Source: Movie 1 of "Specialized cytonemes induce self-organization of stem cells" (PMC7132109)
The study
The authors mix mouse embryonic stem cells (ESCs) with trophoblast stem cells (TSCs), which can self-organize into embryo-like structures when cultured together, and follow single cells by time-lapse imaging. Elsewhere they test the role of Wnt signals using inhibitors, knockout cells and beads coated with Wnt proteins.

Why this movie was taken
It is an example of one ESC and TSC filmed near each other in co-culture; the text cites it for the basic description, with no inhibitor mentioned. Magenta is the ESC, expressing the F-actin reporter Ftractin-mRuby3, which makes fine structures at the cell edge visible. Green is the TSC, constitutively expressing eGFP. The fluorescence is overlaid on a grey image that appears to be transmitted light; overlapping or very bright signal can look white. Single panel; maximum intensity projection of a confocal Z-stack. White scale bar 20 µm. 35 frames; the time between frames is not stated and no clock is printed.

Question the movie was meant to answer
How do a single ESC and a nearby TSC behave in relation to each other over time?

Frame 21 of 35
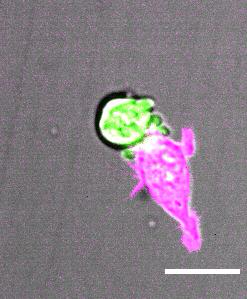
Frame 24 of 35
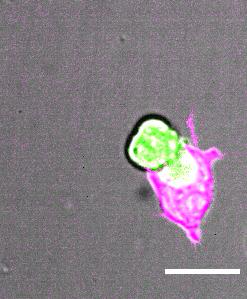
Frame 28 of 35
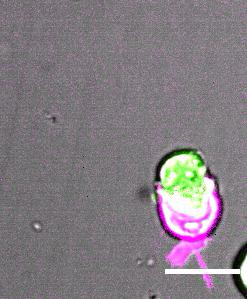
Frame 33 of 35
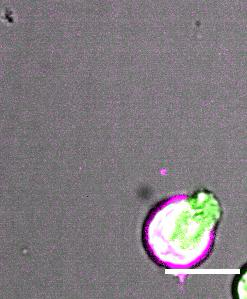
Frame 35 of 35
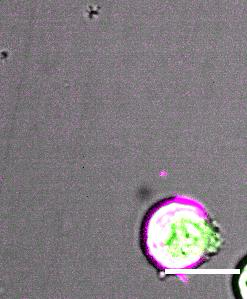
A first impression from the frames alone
An ESC appears to cup, and may partly internalize, a TSC, giving a cell-in-cell-like end state. Seen: a thin bright band inside the ESC end in frame 17 grows into a rounded zone about 10 µm wide by frame 23. eGFP is plain there from frame 24. By frame 35 an eGFP disc lies inside the ESC outline and only a ragged cap projects. ESC edges run up both TSC flanks in frames 25-28. Known: entosis and engulfment by non-professional phagocytes give similar profiles. Inference: ESC-TSC pairing can go beyond side-by-side adhesion. The main alternative is a TSC lying on top of a rounded ESC, which a maximum projection would show in the same way.

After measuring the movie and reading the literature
Embryonic stem cell may partly swallow trophoblast cell
In the one movie of "pairing", a mouse embryonic stem cell seems to draw most of a neighbouring trophoblast stem cell into its outline, ending as one round body with a ragged green cap, but the flat projection cannot show whether the cell is truly inside.

The tests that would settle this claim could not be run: orthogonal slices, a membrane marker on the TSC, dye exclusion and a death marker. The file is a maximum projection, and Methods give three z-positions with a 20x objective.

What is seen is clear, in one pair. Up to frame 17 the ESC meets the round, blebbing TSC along a face. From frame 18 a small patch of saturated green lies inside the ESC end. It grows from 12.6 to 45 µm² by frame 23, about 8 µm across, not 10. At frame 24 it joins the outer TSC through a neck, and ESC edges then run up both TSC flanks. The part of the TSC outside the ESC hull is 48 µm² at frame 35, against 201-225 µm² at frames 12-20. The pair ends as one nearly round body of 21-22 µm with a ragged green cap.

Whether the TSC is inside is inferred. Red in the frame-24 lobe is lower than in the ESC base (208 against 254), as expected if ESC material is pushed aside. The final size fits the summed volume of two cells. The one control series in Fig. 1C looks similar at 0, 3 and 7 h.

Several results count against it. The red test is clear at only 1 of 5 sampled frames. The outside area does not fall while the first lobe forms, and rises at frames 26-28. The size test ignores height and borrows ESC sizes from other cells. In Fig. 1C magenta covers the TSC outline, so it shows overlap and not displacement. I therefore put deep indentation at about 65%, complete enclosure at about 30%, and a TSC lying on or under the ESC at about 28%.

Cause is untested. The TSC blebs from the start, so clearance of a damaged cell is the simplest reading, ahead of entosis-like entry. Blebbing alone does not prove dying: the Movie 2 TSC blebs and later divides.

The paper shows this but, in the passages read, calls it only pairing; Fig. S1 and some other figures were not viewed. The nearest opened paper has ESCs entering mesenchymal stem cells (PMC5101832); blastocyst cells engulfing dying neighbours are also known (PMC8085119). What is left as new is the ESC as outer cell and a TSC as inner cell, in one movie and one similar still series: a possible new case of a known kind.

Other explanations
Is the TSC inside at all?
1. TSC lying on or under the ESC: about 28%. For: projection of few planes; late channels near saturation; magenta over the TSC in Fig. 1C; red test weak in 4 of 5 frames. Against: lowered red at f24, necked lobe, flanking edges; dark refractile rim suggests a tall body.
2. Side-by-side compaction with optical glare: about 7%. For: saturated display; outside area unchanged at f18-22. Against: outside area down to 48 µm² by f35.

If inside, mechanism (all untested; estimates are judgement):
a. ESC clearing a damaged or dying TSC: about 50%. For: TSC blebs from frame 1 and ends as a ragged cap; dark lobe in Fig. 1C; the group's protocol warns of dead cells after poor handling. Against: the TSC in Movie 2 also blebs and then divides, though the text cites that movie for IWP2-treated TSCs.
b. Entosis-like entry of a live TSC: about 30%. For: blebbing, narrow neck. Against: no junction or contractility data.
c. Fusion: about 10%. Against: green keeps a distinct disc; leakage is not excluded because green saturates.
d. Unresolved: about 10%.
ESC rounding from f26 may be mitotic (Movie 3 shows mitotic rounding). That could explain the round shape but not the inward lobe.

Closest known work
- PMC5101832 (opened in part), nearest: mouse ESCs enter mesenchymal stem cells by entosis in co-culture (about 1.75% of cells after 6 h). Same: cell-in-cell between an ESC and another stem cell. Differs: the ESC is the inner cell; partner is not trophoblast. It also cites trophoblast removing uterine epithelial cells by entosis.
- PMC8085119 (opened in part): mouse blastocyst ICM and TE cells engulf apoptotic neighbours. Same: embryo-lineage cells as non-professional phagocytes. Differs: in the embryo, dead cells.
- PMC8449058 (opened by keyword): same group's protocol; pairing scored by contact and distance; "pair with or uptake the source of Wnt" is the nearest wording.
- PMC5505699 (abstract only): mitosis can drive entosis.
- The group's 2021 paper on pluripotency state and cytonemes: cited in the protocol, not found by search, not checked.
Left as new, if real: an ESC as the outer cell and a TSC as the inner cell, in one movie and one similar still series.

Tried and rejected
- Green-minus-red split: white zones saturate in all channels, so inside area was underestimated and noisy; replaced by saturated-green area in the ESC hull.
- Red level as proof of displacement after f30: rejected; the ESC base is itself only 23% saturated.
- mRuby bleaching as cause of lower red: thin structures keep a similar red excess (medians 103-119 early, 82-113 late), so unlikely as main cause.
- Strict outside-to-inside transfer of area: not seen at f18-22.
- A "12-fold growth" figure in my first draft: dropped, because its late value is an upper limit.
- First script failed on import.
- Movies 4-8 not opened: legends list ESC protrusions only.

